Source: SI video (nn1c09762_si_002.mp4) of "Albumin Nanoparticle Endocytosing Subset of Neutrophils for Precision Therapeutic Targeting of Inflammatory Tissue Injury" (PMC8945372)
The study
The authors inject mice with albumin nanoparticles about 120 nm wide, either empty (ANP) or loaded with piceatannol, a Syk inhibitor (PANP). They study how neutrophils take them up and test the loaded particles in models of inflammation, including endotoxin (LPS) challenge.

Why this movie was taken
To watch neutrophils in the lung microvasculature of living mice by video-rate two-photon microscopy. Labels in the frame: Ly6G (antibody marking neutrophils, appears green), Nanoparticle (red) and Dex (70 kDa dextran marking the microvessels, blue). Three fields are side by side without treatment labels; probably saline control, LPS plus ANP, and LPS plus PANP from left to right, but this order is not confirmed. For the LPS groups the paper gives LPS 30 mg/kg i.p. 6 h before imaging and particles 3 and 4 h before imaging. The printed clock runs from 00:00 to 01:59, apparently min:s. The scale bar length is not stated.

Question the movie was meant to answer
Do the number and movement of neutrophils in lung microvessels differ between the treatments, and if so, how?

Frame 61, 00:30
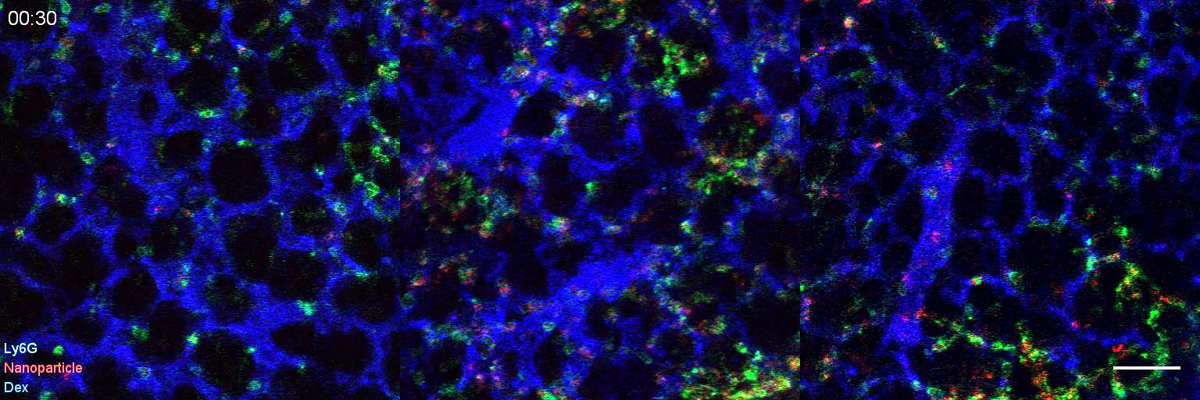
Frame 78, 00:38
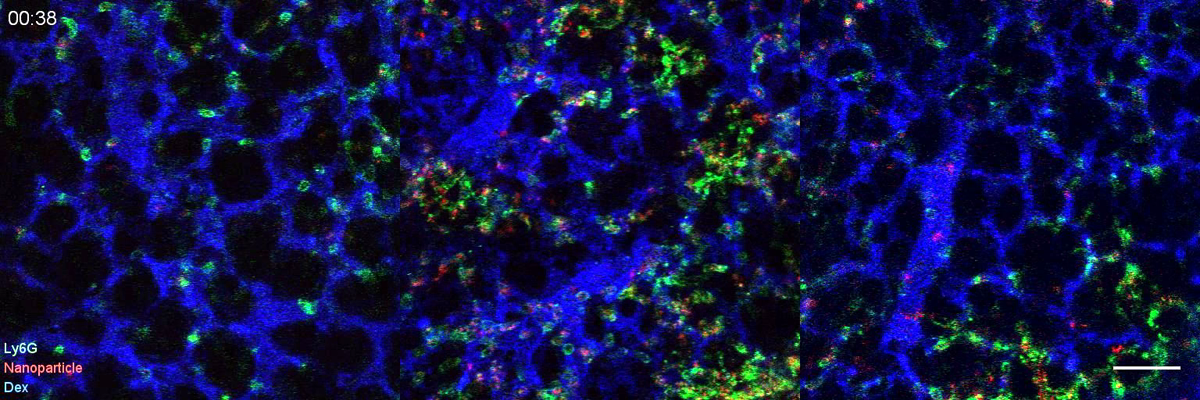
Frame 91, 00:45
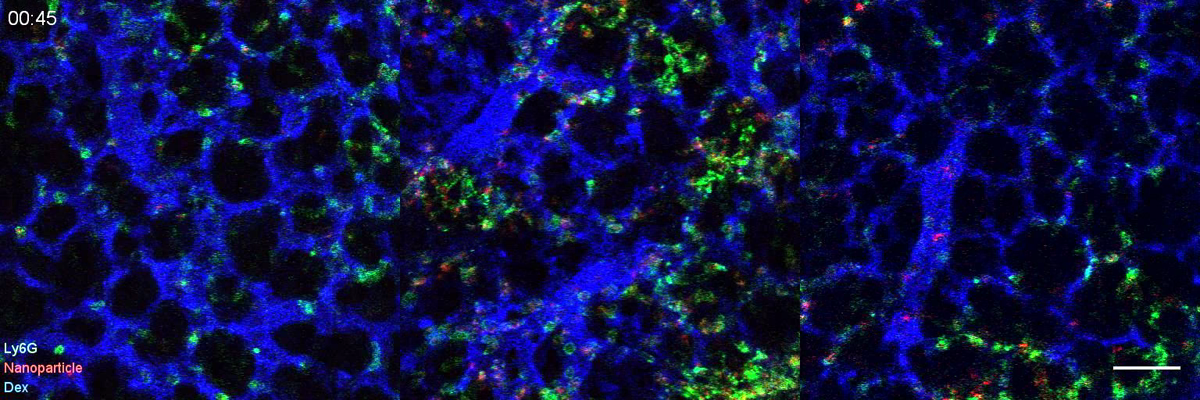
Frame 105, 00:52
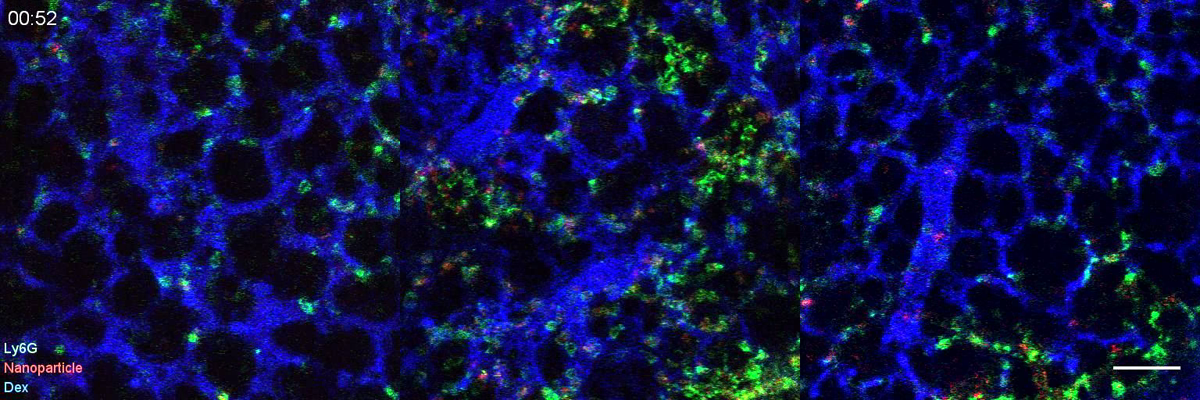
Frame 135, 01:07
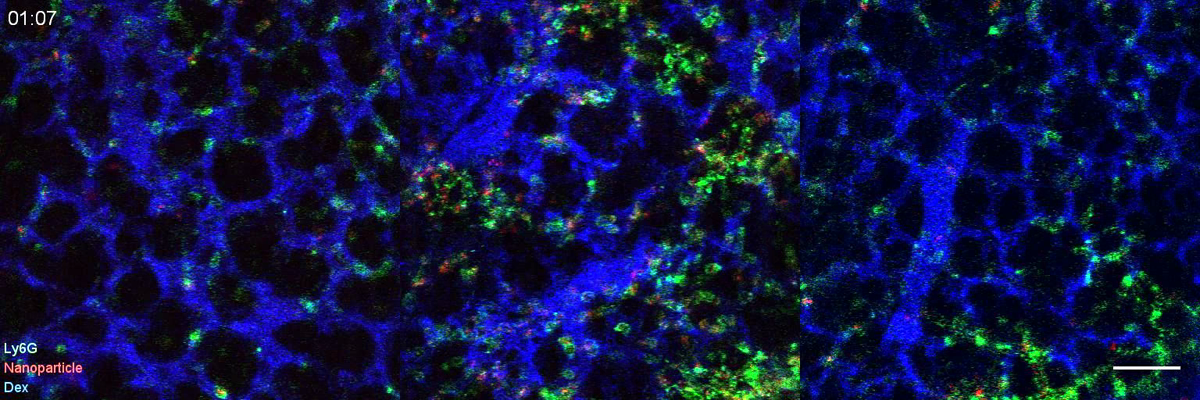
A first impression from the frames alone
Neutrophils creep along a wide vessel, gather at a side-branch region and then enter capillaries, suggesting crawling in a feeding vessel. Seen: the tracked ring moves one way along the vessel from 00:27 to about 01:00 and stops near the middle deposit. Another ring waits on the opposite wall there. At 01:46-01:51 a cell leaves that region into a septum and rounds an alveolus. A Ly6G cell also appears at the start of the neighbouring septum by about 01:18-01:22. Inference: if blood runs from vessel to capillary, this is an arteriole and neutrophils are crawling or being pushed downstream to a staging point. If it is a venule, the cells entered capillaries against flow, which would be more surprising. In many tissues luminal crawling is best described in venules.

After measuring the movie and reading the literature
Three neutrophils creep down a small lung vessel
In one living mouse lung, three of eight tracked neutrophil-marked objects in a roughly 22-micrometre vessel crept clearly, all the same way, and different neutrophils moved off through its side openings, but whether this vessel supplies or drains those capillaries could not be tested.

The test this finding needs, the direction of blood flow, could not be made: the movie samples every half second in one plane, dextran texture gives no flow signal, and the vessel's width, 15-29 um, does not taper steadily. Whether the vessel feeds or drains the septa is therefore inference.

What is seen is narrower than the title claimed. Of eight Ly6G objects tracked in the right field's wide vessel, three moved at least 14 um, all down-vessel; a fourth, weaker track moved about 10 um the same way; four stayed within 4 um, one of them edging about 2 um the other way. Tissue drift is small and was corrected, with known shifts recovered. Three agreeing directions could be chance.

Ring A is in the vessel from the start. It creeps to the shoulder by f51, lets go at f54, lands roughly 20 um lower by f55, and creeps on to the left wall, where it stops near f136. Ring B, said to wait, is still for about a minute and then creeps on; the particle deposit used as a landmark also moves 20 um. That removes the evidence for a gathering point.

Three cells leave by septa, and none was traced from a creeping ring. One appears over ring B at f117 and stretches into the lower mouth within two seconds. One appears at the right mouth at f213, pauses, then covers about 40 um in 1-1.5 s. One leaves by a left branch at f93-98, about 10 um/s at first. All three go outward, but for none was passage from the lumen seen directly. With ring A's jump, three of three fast moves beside the vessel are down or outward, which mildly favours supply. Against it, cell C creeps from a septal mouth into the vessel, as drainage, upstream crawling or a connecting vessel would allow. I put supply at 0.5.

The middle field does not clearly repeat it: of three rings, two drift one way, one track being doubtful, and the third slightly the other.

The source paper's Figure 7D,E gives mean number and velocity only; text and supplement passages read add no vessel type or direction. Crawling in lung microvessels is known, closest in PMC11615809, and lung is a stated exception to venule-only adhesion. What remains is a description of three cells in one vessel. First-pass dextran, full-rate red-cell tracking and a depth stack would decide it.

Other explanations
(1) Venule or drainage: C entering from a septum fits; 3 of 3 fast moves outward do not, if those cells came from the lumen; 0.25. (2) Connecting vessel or mixed flow among septa: fits C entering and three leaving; 0.25. These two and the supplying reading (0.5) are alternatives; the next ones can hold alongside. (3) Rings in capillaries above or below: no depth stack; A's jump and path inside the outline argue against it for A, not for B or the wall objects; 0.2. (4) Septal cells came from out-of-plane capillaries: not excluded for any of 3; about 0.35 for the f213 cell. (5) Passive rolling or pushing instead of crawling: speeds 0.3-0.7 um/s do not decide; 0.3. (6) Chance agreement in direction: 3 of 3 movers has probability 0.25 if directions were random. (7) Drift: rejected.

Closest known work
Nearest opened: PMC11615809 (passages): Ly6G neutrophils crawl in mouse lung microvessels at 5.6-10.9 um/min (0.09-0.18 um/s). Same: intravascular crawling with nanoparticles in lung; differs: our three movers are faster (0.28-0.66 um/s), and no wide-vessel path or septal departure appears in the passages read. PMC8089477 (passages): crawling in lung microcapillaries; cites a dog study with no arteriole or venule engagement at rest. PMC5438556 (passages): adhesion is venular in most tissues, with lung excepted. PMC7933415 (passages): neutrophil hops through lung capillaries; arterioles found by first-pass dextran, the test missing here. PMC12453104 (passage): pulmonary arteriole microemboli, not crawling. PMC10503216 (listing only): crawling against flow. Left as new: only the description of three cells creeping one way in a wider lung vessel of unknown type.

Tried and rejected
Kymograph correlation for flow: no dextran signal; red none; green weakly positive at +5 px per frame, from creeping or bright cells. Taper: not monotonic. Phase correlation: degenerate. First event detector too permissive, 2144 events; strict one gave 25 over a larger window. My first report said none of those 25 went toward the vessel; I had not viewed them all. Now viewed the four isolated remaining detections: f23 is a cell moving left in another capillary not shown to join this vessel; the f36, f103 and f192 ones are brightness changes at existing spots. The rest are repeats at tracked cells or flicker in the bright lower cluster, and the detector flagged the f213 cell only from f215, so it can miss moves. A neighbouring septal cell moved 0.7 um. PMC5472445 unavailable.

